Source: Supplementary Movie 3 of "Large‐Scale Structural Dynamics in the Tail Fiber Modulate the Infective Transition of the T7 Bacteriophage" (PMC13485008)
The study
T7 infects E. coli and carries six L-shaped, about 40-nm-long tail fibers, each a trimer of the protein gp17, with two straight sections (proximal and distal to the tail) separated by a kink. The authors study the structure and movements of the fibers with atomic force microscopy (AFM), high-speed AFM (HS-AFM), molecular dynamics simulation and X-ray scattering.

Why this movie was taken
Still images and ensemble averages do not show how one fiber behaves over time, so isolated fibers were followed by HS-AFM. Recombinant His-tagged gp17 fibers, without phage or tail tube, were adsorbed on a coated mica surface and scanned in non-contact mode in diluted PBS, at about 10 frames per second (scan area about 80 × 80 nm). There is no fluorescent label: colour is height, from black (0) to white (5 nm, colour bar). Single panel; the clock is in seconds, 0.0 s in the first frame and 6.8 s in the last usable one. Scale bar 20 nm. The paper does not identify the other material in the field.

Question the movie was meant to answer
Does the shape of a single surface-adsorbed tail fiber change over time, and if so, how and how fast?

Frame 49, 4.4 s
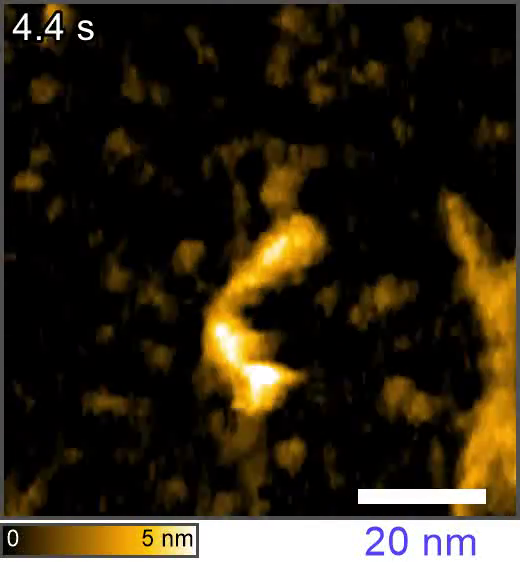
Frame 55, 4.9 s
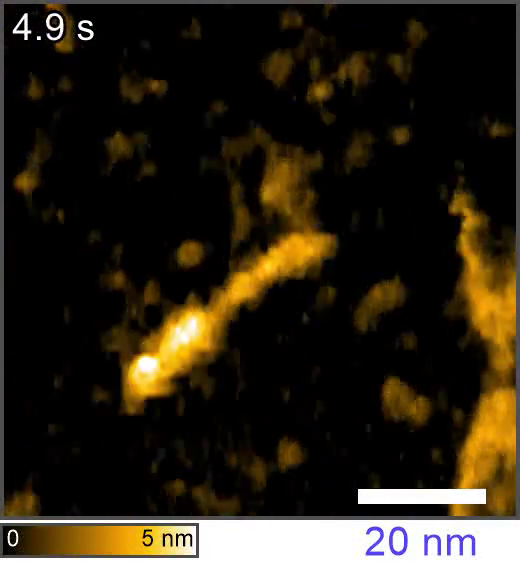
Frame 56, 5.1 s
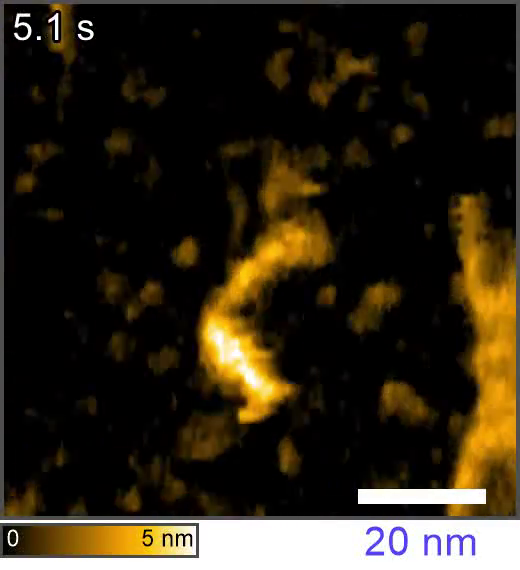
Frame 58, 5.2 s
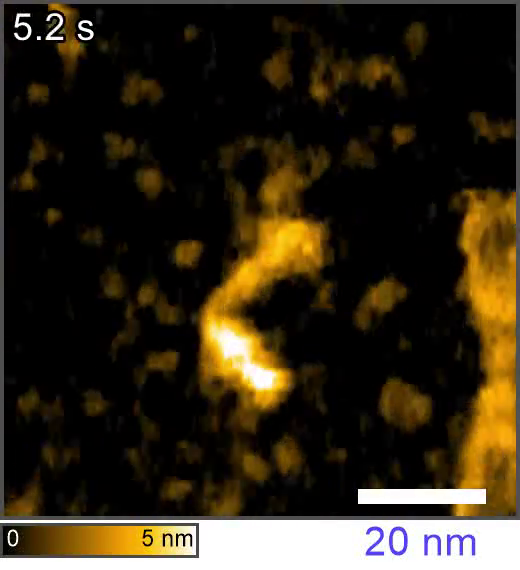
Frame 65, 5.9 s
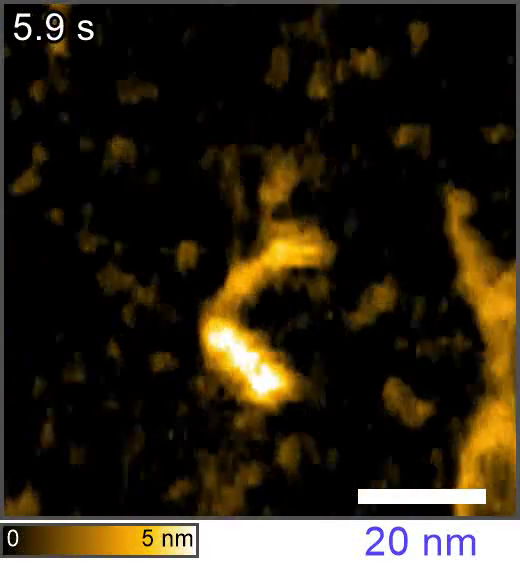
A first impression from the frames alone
One fiber opens from a right angle to nearly straight and refolds to the same side, each within about one scan. Seen: bent at 4.8 s, nearly straight (about 41 nm end to end) at 4.9 s, bent again near 95 degrees at 5.1 s. Fixed patches do not move, and the short arm's old site is empty in the straight scan. The slim/thick junction stays within a few nanometres of the old kink and shows a low, narrow waist. This is direct, reversible hinge motion of one trimer, in contrast to a rigid L shape. Inference: the waist is a flexible linker and the hinge. Not separable here: thermal motion, mica release or a tip push.

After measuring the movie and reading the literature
Virus tail fiber briefly snaps straight, then rebends
One tail fiber of the T7 virus, normally bent at about a right angle, was caught nearly straight in 1 of 51 scans and was bent again in the next, which is exactly the event the source paper shows in its Figure 5.

The T7 tail fiber in this movie has a slim proximal arm and a thick distal arm meeting at a kink. In 50 of 51 distinct scans it is bent, 99 +/- 7 deg by my fit; in one it is nearly straight, 171 deg, and in the next it is bent at 102 deg. So the finding is one event in one fiber. It is real: the distal arm's usual site is empty in that scan alone (0.05 nm against a median of 2.89), and its new site is filled in that scan alone. The proximal arm and surrounding patches stay in place, so drift or another molecule is very unlikely.

The simplest reading is rotation of one trimer about its hinge: the distal arm lines up with the proximal arm, then returns to its former place with about the same contour length. The path between scans is not seen. A second fiber, in Movie S2, opens partly in two intact scans of 307, near 146 and 134 deg. A third, in Movie S4, keeps its distal arm in place in all 449 decoded frames. Full straightening was therefore found in neither of the other two fibers.

The trigger is untested, because no scan with another tip force or direction is available. Torn rows show that the distal arm is unsteady under the tip. The distal tip moved almost along the fast-scan axis, but rotation between the two arm directions predicts just that (173 deg against about 175 observed), and ordinary tip steps in this movie are nearly isotropic. In Movie S2 the steps are larger along the scan axis, where the arm also lies, so the tip cannot be excluded. Against the waist as proof of the hinge, the proximal arm has a second dip of similar height, and the fitted kink shifts 3.7 nm in the straight scan.

The source paper already reports all of this. Section 2.4 describes rare complete straightening and return, citing this movie; Figure 5 shows the same event at 98, 171 and 91 deg; the supplement names the movie for it. The paper also identifies the hinge residues, simulates bending and notes that the surface traps smaller angles. A flexible kink was marked earlier in static EM of the T5 fibre.

Nothing of the finding is left as new. I add only that the figure and movie clocks disagree and that 0.136 s between scans does not by itself support 'less than 0.1 s'. The observation is sound but is the movie's headline result, so it scores low.

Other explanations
1. Tip push or pull on a weakly held arm as trigger (about 35%; compatible with a real hinge). For: rows are the fast-scan axis (frame 25 SD of row means 0.233 against 0.09 for columns); rows across the distal arm are notched or torn in frames 16, 32 and 35 and uneven in 22; in Movie S2 scan-to-scan tip steps are larger along x (rms 3.7 against 1.7 nm), though that arm lies mostly along x and streaks shift the fitted end. Against: in this movie ordinary tip steps are nearly isotropic (1.47 against 1.36 nm, n = 48) and mostly perpendicular to the arm (1.74 against 0.99); frame 55 is unstreaked and the arm returned. The tip's 18.5 nm horizontal, 1.6 nm vertical displacement (about 175 deg) is what pure rotation between the two arm directions predicts (173 deg), so it is no evidence for tip driving.
2. Out-of-plane flip or rotation through the proximal coiled coil (about 15%): not resolved between scans.
3. Different molecule or inserted scan (under 3%): proximal arm, side material and patches are unchanged; raw data not available.
4. Drift, scan distortion or display scaling (under 2%): patches stay put.
5. Distal arm lost and replaced (under 2%): needs both at the same site within two scans.

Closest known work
Nearest: PMC13485008 (opened, source): the identical event, angle and hinge interpretation; nothing of the finding is left as new. What I add is only checking: scan count, clock discrepancies and the scan-axis test.
PMC9569847 (opened at passages): same group, T7 on E. coli by TIRF and AFM, shows surface-bound tail fibers; no single-fiber hinge motion in the passages read.
PMC4690869 (opened at passages): EM of T5 L-shaped fibres marks an 'apparently flexible hinge, or kink'; same idea in another phage, static images.
PMC6702177 (search listing only, not opened): T7 portal and fiber-less tail structures.

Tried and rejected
First two-segment fit without length limits collapsed on several frames including 55; replaced by the length-bounded fit. My earlier suggestion that motion along the fast-scan axis hints at tip driving was tested and dropped: predicted rotation chord 173 deg, observed about 175. Faint patch below the kink in frame 56 (0.56 nm) as a trace of the swinging arm: frames 25, 35 and 73 give 0.62, 0.51 and 0.64. S2 fits above 160 deg rejected on viewing. Low waist as unique hinge marker rejected: second proximal dip. Figure S4 image not viewable.

